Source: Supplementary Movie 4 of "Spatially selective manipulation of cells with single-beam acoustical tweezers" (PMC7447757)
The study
The authors build a miniaturised transducer (spiral electrodes on a piezoelectric plate, about 45 MHz) that sends a focused acoustical vortex, a quiet core surrounded by a ring of high sound intensity, into a microscope chamber. They test what it does to individual human cells.

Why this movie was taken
It looks at a target cell and its neighbours when the tweezers are used among other cells. Unlabelled MDA-MB-231 human breast cancer cells are suspended in a 38 µm high chamber on glass treated against adhesion, seen by transmitted light on an inverted microscope (×20 objective); grey levels are not a marker. The vortex position is fixed; a motorised XY stage moves the chamber, so the cell field can shift as a whole. Four triangular marks on the transducer's glass show where the core is; the out-of-focus dark blurs are probably these. The movie has two parts, made with "Tweezer 1". Frame interval, playback speed and on/off times are not stated; no clock or scale bar is visible in the first and last frames. Mean cell radius is about 9 µm.

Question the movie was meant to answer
How do the cell at the vortex core and the cells around it behave when the tweezers are used, in each part?

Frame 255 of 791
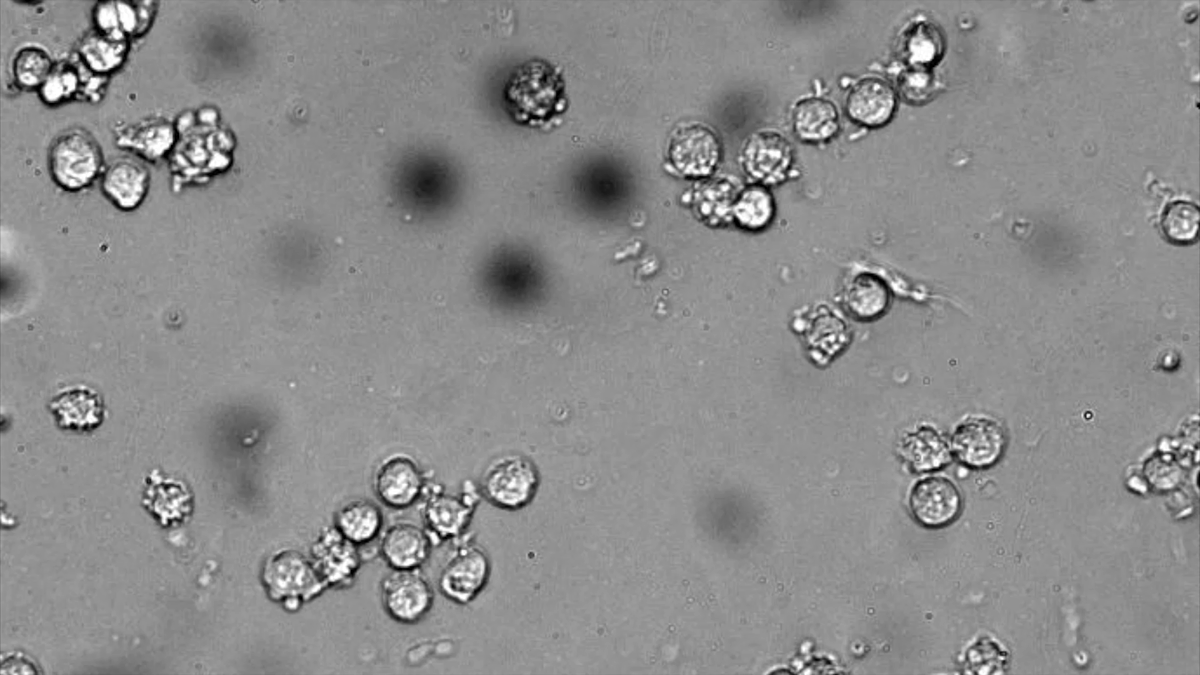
These MDA-MB-231 cells come from a breast carcinoma and normally spread and crawl on a substrate. On anti-adhesive glass they have little to grip, so cortical actomyosin tension rounds them up. Cells are generally slightly denser and stiffer than their medium, so sound should push them away from high intensity: a cell inside the vortex ring is driven into the quiet core and held, while one outside may be repelled by the ring or left alone where the field is weak. The movie's opening card claims that this ring lets a cell be moved among free cells without coalescing with them, so contact between target and neighbours is the thing to watch. Any such movement would be passive, not migration.

At this moment the core appears empty. Three dark blurs, with a fourth probably partly hidden behind a lone, knobbly cell, frame a cell-free space, and that cell sits at its edge, about one and a half cell diameters from the presumed centre. The nearest neighbours form a touching group of four, and other cells lie singly or in loose clusters. Many are smooth and round; others carry bleb-like bulges, suggesting cortical detachment from stress, detachment or early death, which cannot be separated without a viability dye. One cell lies against a thin, tapering strand, perhaps a residual process or debris. A single frame cannot show whether the sound is on.

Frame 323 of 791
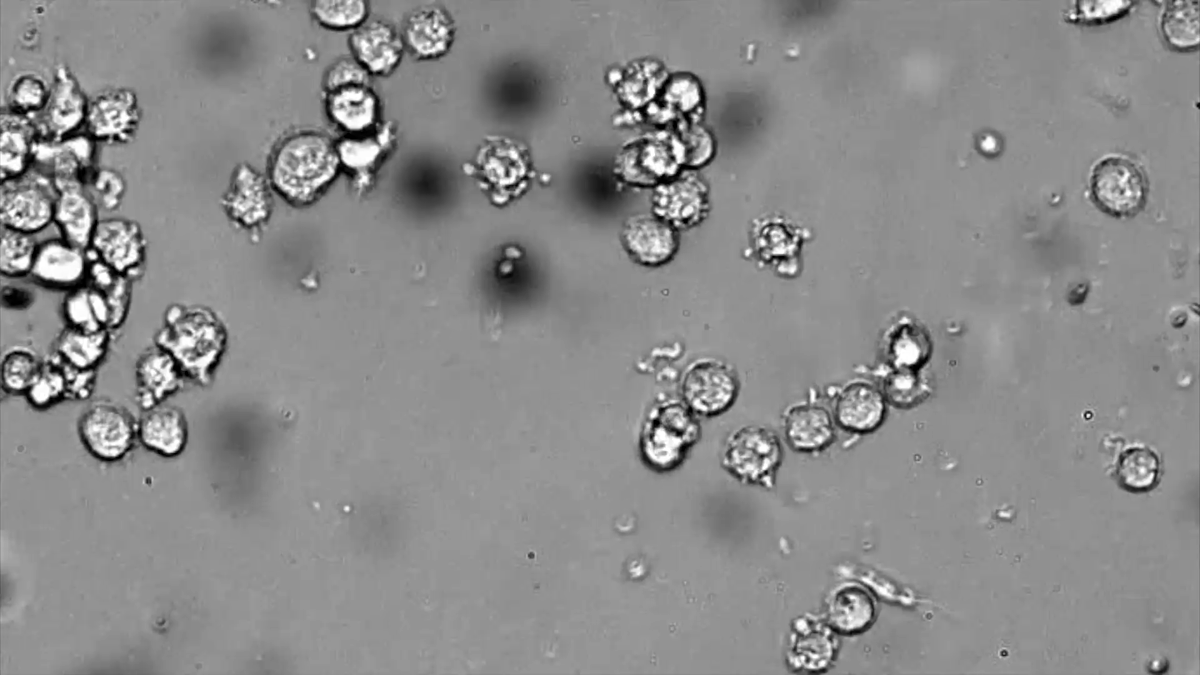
The lone, bleb-bearing cell has become the tweezers' target and is held in the vortex core. It first travels with its neighbours and without turning, so the stage delivers it between the four marks. Around frame 279, while the field stands still, it starts to shift by itself and to spin counterclockwise as viewed, so the sound has probably just come on. It then stays near the core while the field moves on by almost four cell diameters, probably because the surrounding ring pushes it inward whenever drag pulls it out. It completes at least a full turn, in steps of roughly 15° per frame, so the vortex or the fluid it stirs applies a torque. A free vesicle-sized body circles it in the same direction, from the far mark round to the opposite side, which suggests streaming. Passing neighbours are not pulled in, even those just outside the marks.

The neighbours are not wholly unaffected. During the stage move, the touching group of four loosens: one cell keeps its place in the adjoining chain, while the others turn and lag. A pair on the opposite side also rotates. Weak outer sound, streaming or stage-driven shear could do this, since these contacts seem loose. The captured cell's bulges look more distinct, but focus or rotation could explain that, so damage cannot be inferred.

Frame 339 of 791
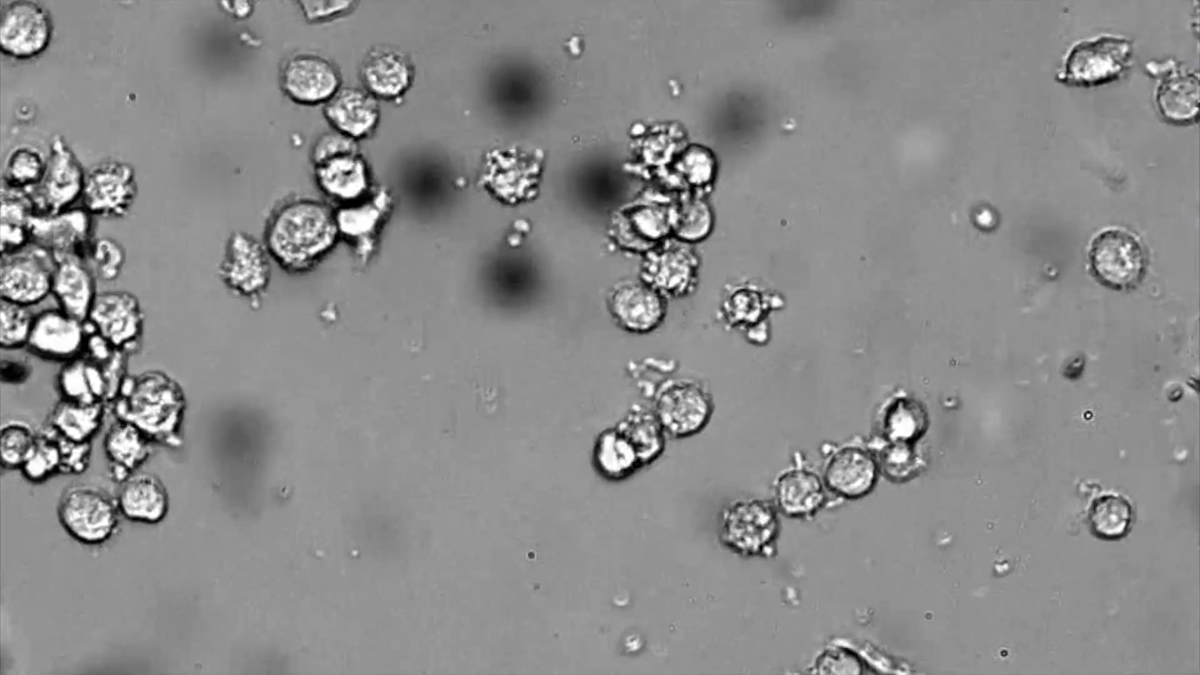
The trap continues to hold its target: the bleb-bearing cell stays within about a quarter of its diameter of its earlier place while most of the field advances by a further one and a third cell diameters. It keeps spinning counterclockwise, by more than a third of a turn, so much of the rearrangement of its bulges is rotation; it also seems to tumble near the end, and a real change in its blebs cannot be excluded. The free body circles it by another half turn the same way. The large cluster just outside the marks passes with its contacts largely intact, showing that the strong force is local.

Other cells drift independently. Two bleb-bearing cells close up on the large aggregate, a small group below the core lags by about a cell diameter and turns, and a distant single cell also slips. They drift toward the same side from both sides of the core, which fits loosely held cells in a shared flow better than radial repulsion and weakens that explanation for the earlier loosening. Two vesicle-sized bodies by one mark move toward the core against the field, perhaps carried by streaming or sound.

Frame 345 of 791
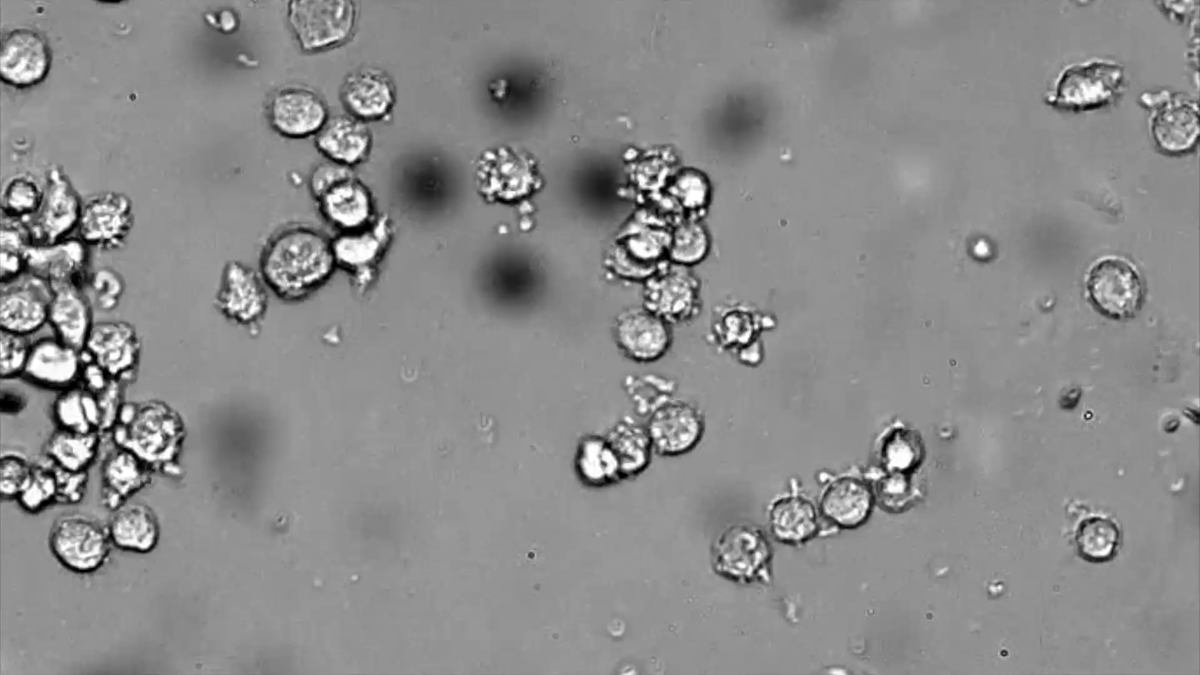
Fluid close to the core keeps circulating, and now visibly without the target turning. The target moves by less than a tenth of its diameter while most of the field advances about half a diameter, so it remains held. After one rearrangement of its bulges, probably a tumble, it keeps nearly the same orientation. Around it, vesicle-sized bodies still move faster than the field and turn the same way, counterclockwise as viewed. One sweeps along the far side of the core to a mark, another curves from a neighbouring mark to beneath the target, and the earlier pair closes in under the cell while edging sideways.

Radiation force scales roughly with particle volume but drag with radius, so these small bodies probably follow acoustic streaming while the larger cell is held by the trap. Bodies that circle a non-turning cell cannot be stuck to it, which strengthens the streaming explanation.

The adjacent aggregate lags slightly but stays together. More distant groups also turn, not in a simple swirl, so stage-driven flow may contribute there.

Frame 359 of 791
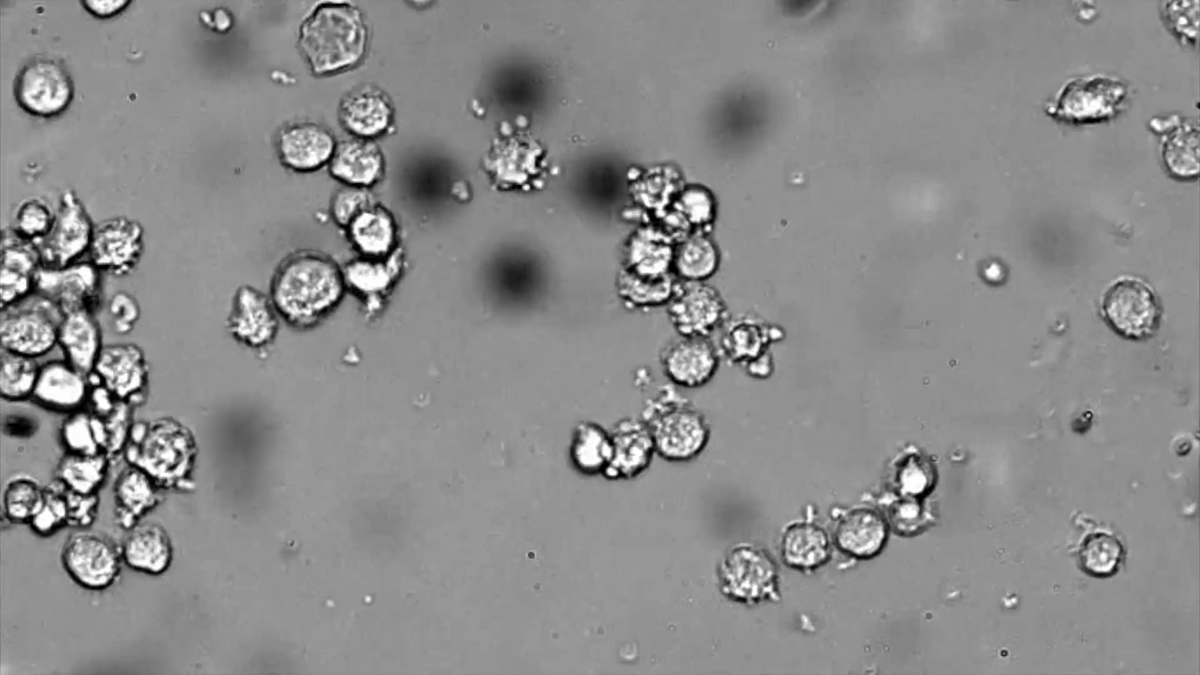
The circulation around the trap keeps running when the stage almost stops, so it is probably acoustic streaming and not flow made by the moving chamber. The two bodies beneath the target travel around one side to its far side, about half a turn counterclockwise as viewed. The target itself resumes spinning and turns by nearly the same amount, so this pair is probably held against it and carried round. Other, free bodies follow the same direction farther out, from the far mark toward the next and then inward, so both rotation of the cell and flow of the fluid are present.

The target stays trapped but shifts about a quarter diameter against the field's motion, ending slightly off the centre of the marks. Reduced drag as the stage slows may let it settle back toward its balance point; when the field finally moves sideways, the cell follows only partly.

The adjoining aggregate stays together, but its end cell swings to touch a blebbing neighbour, in the circulation's direction. The group of three turns and slips differently, so no single swirl explains the distant cells.

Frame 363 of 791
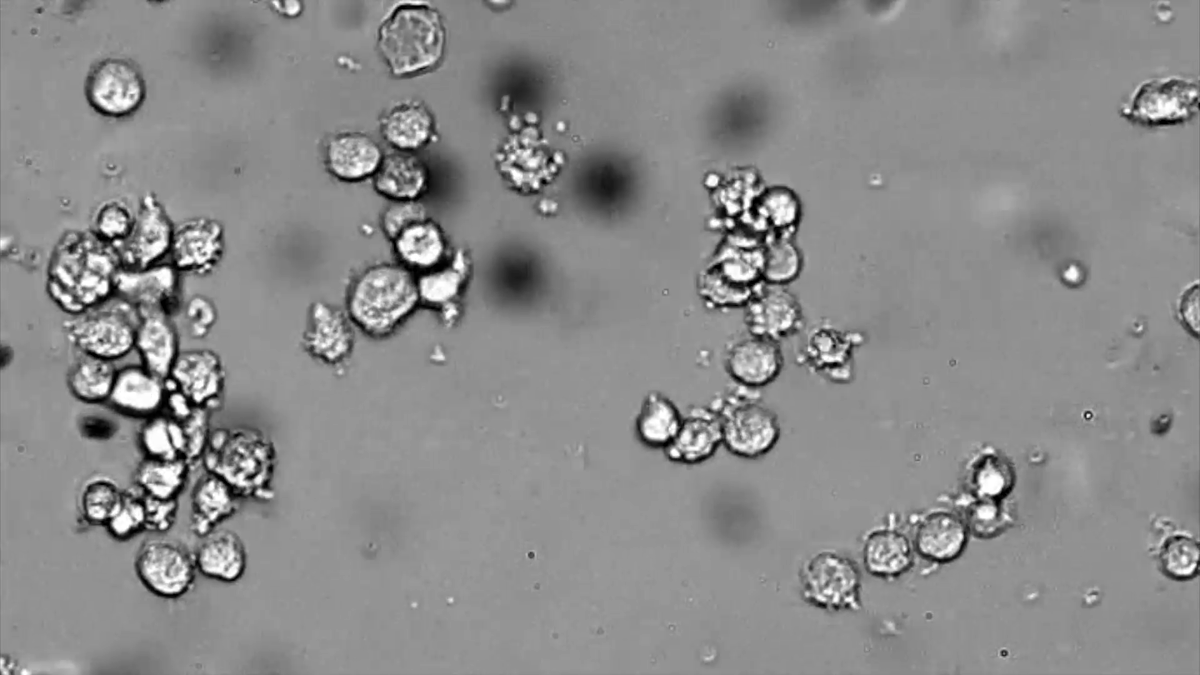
The cells approaching the vortex now respond to it, while the trap still holds its target. The target moves only about a fifth of its diameter as most of the field shifts sideways by more than a cell diameter, so it yields a little to drag before the inward force balances it.

The group of three on the incoming side, with the two small cells linked to it, falls behind the field by about half a cell diameter and drops slightly. The large cell behind them does not lag, so the chain turns and compacts. On the outgoing side, the nearest end of the aggregate moves slightly ahead. This opposite displacement suggests a weak outward push by the ring, making repulsion more plausible than I judged earlier, though streaming could contribute.

Circulation continues: a vesicle-sized body passes from a mark to beneath the target and onward, counterclockwise as viewed. Farther out, the trio turns and the blebbing cell loses its recent contact with the aggregate, so that contact was weak.

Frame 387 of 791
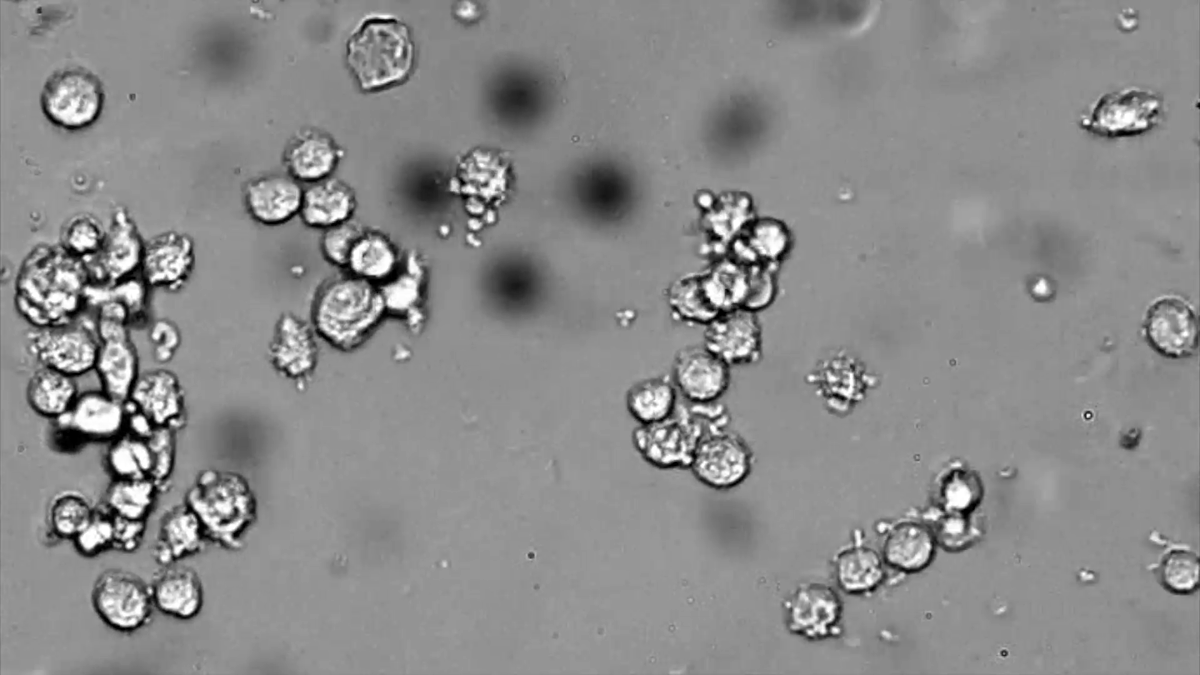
The trap keeps hold of its target as the stage finishes its sideways move, pauses and reverses. The cell slips back about a third of a diameter against the last of the forward motion, creeps slightly during the pause, then shifts under a quarter diameter as most of the field reverses by nearly one. It ends off-centre toward one mark, perhaps where trapping balances drag and streaming.

During the pause, the vesicle-sized bodies swing together about half a turn counterclockwise, from one side of the target to the other. Their staying grouped favours attachment to a turning cell, though streaming remains possible.

The ring now more convincingly repels its neighbours. The trio moves against the field by about a cell diameter, away from the core, still hinged to the trailing group, then keeps creeping. Opposite it, the upper aggregate and detached blebbing cell slip slightly outward in both stage directions, which simple drag lag would not produce. Farther away, the aggregate's end cell folds inward and a large blebbing cell drifts from its cluster, probably through weak contacts and shear.

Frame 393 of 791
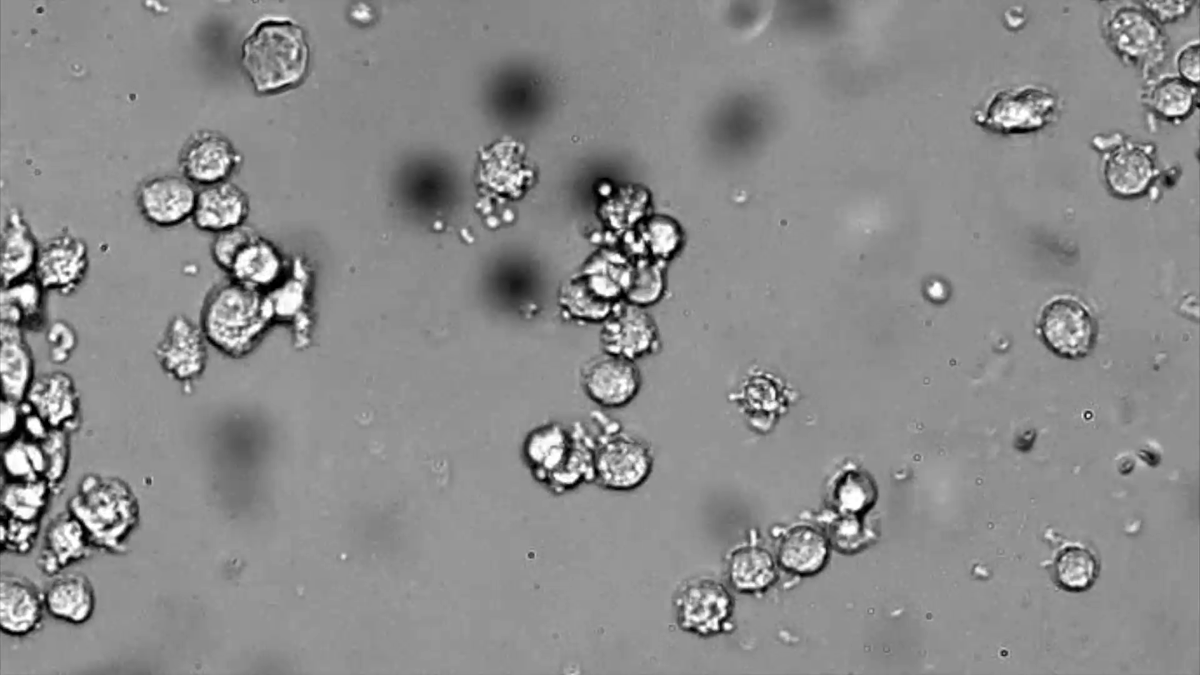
The trap now shows its restoring force directly: the target recoils toward the centre of the marks even while the field is still rushing the other way. It yields slightly as the field begins its fastest shift, then travels back by almost half a diameter. Most of that return happens while its neighbours still move outward past it at full speed, and only the last part after they stop. Fading drag alone therefore cannot explain it; the inward force must exceed drag at that moment, perhaps after a rise in sound power, which the movie does not report. Vesicle-sized bodies trail behind the recoiling cell, and one group shifts counterclockwise from its side to beneath it, so turning or streaming continues.

The upper aggregate is carried to about two cell diameters from the core, over one mark, yet nearly keeps pace with the field and is not captured. That weakens my claim of convincing repulsion; any outward push is weak, short-ranged or outweighed by drag. The trio also moves with the field.

Farther out, the aggregate's end cell folds onto its blebbing neighbour, opening a gap from the chain, and keeps moving as the stage stops. Streaming or residual flow probably turns these loosely joined cells. The lone blebbing cell lags early by about half a diameter.

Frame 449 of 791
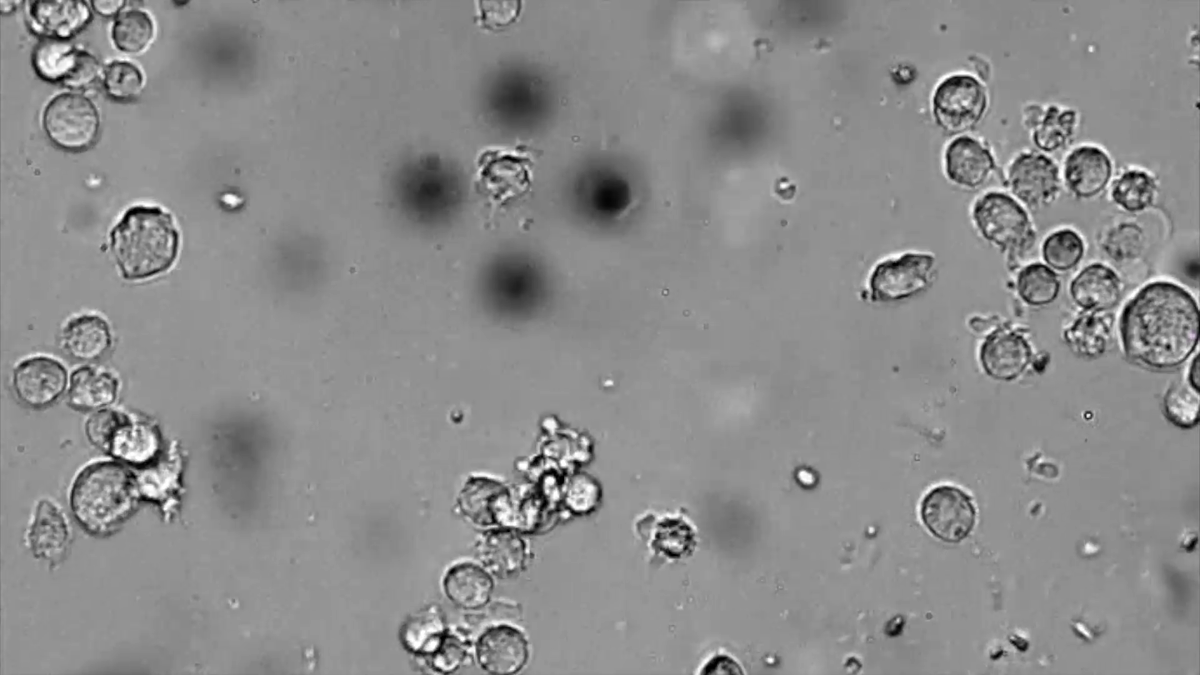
The trap now separates its target completely from its neighbours: the target stays within about an eighth of its diameter while the field moves sideways by about two cell diameters, slows, then moves downward by over three. This is passive relative transport, with the inward force balancing drag.

The ring's repulsion gains its strongest support, so my last note undervalued it. As the upper aggregate is carried past the core, its nearest end is displaced outward by about a cell diameter relative to the field, and slightly against the counterclockwise circulation, so streaming does not explain it. In earlier vortex tweezers, particles touched by the first ring were likewise pushed away (PMC6461452). The aggregate turns and compacts without breaking up, so its contacts withstand this push; it keeps turning as it leaves, probably in residual flow.

The target spins counterclockwise again. A clump of bodies fixed to its surface is carried from beneath it right around and past its starting side, while free bodies farther out take longer to pass from beneath to its far side. The spin and the streaming are thus separate motions in the same direction. The later, smoother appearance of target and neighbours coincides with a focus change, so bleb loss cannot be inferred.

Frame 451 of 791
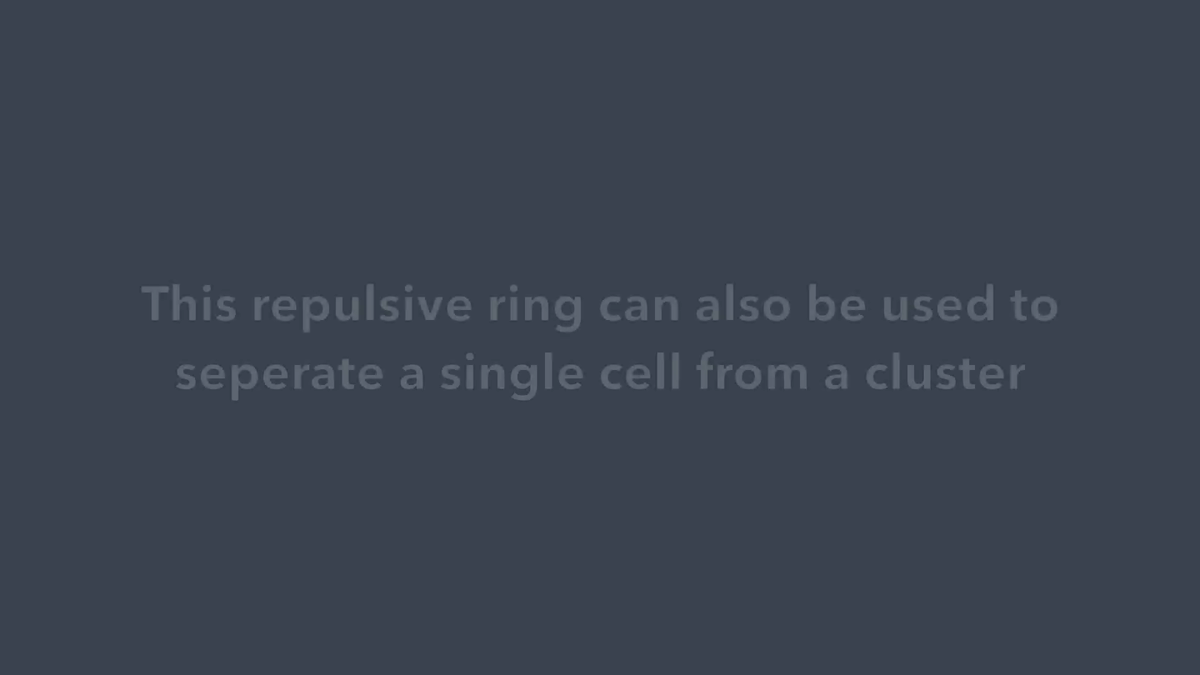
No cells are visible here: a title card closes the first part, so this interval neither tests the trap nor shows what became of the target. The card says the "repulsive ring" can also separate one cell from a cluster. The authors therefore read the ring as repelling neighbours, in line with my last note, but this is their interpretation and not new evidence.

The second part should set acoustic force against cell–cell adhesion. If the ring falls between a cell in the core and its partners, it should push that cell inward and the others outward, loading their contacts until they hold or fail. In other work, MDA-MB-231 cells have little E-cadherin, so their contacts are probably weak. Yet the aggregate in the first part turned without breaking up, so separation is not assured. Convincing evidence would be a held cell parting from neighbours that move outward, rather than contacts loosening through flow alone.

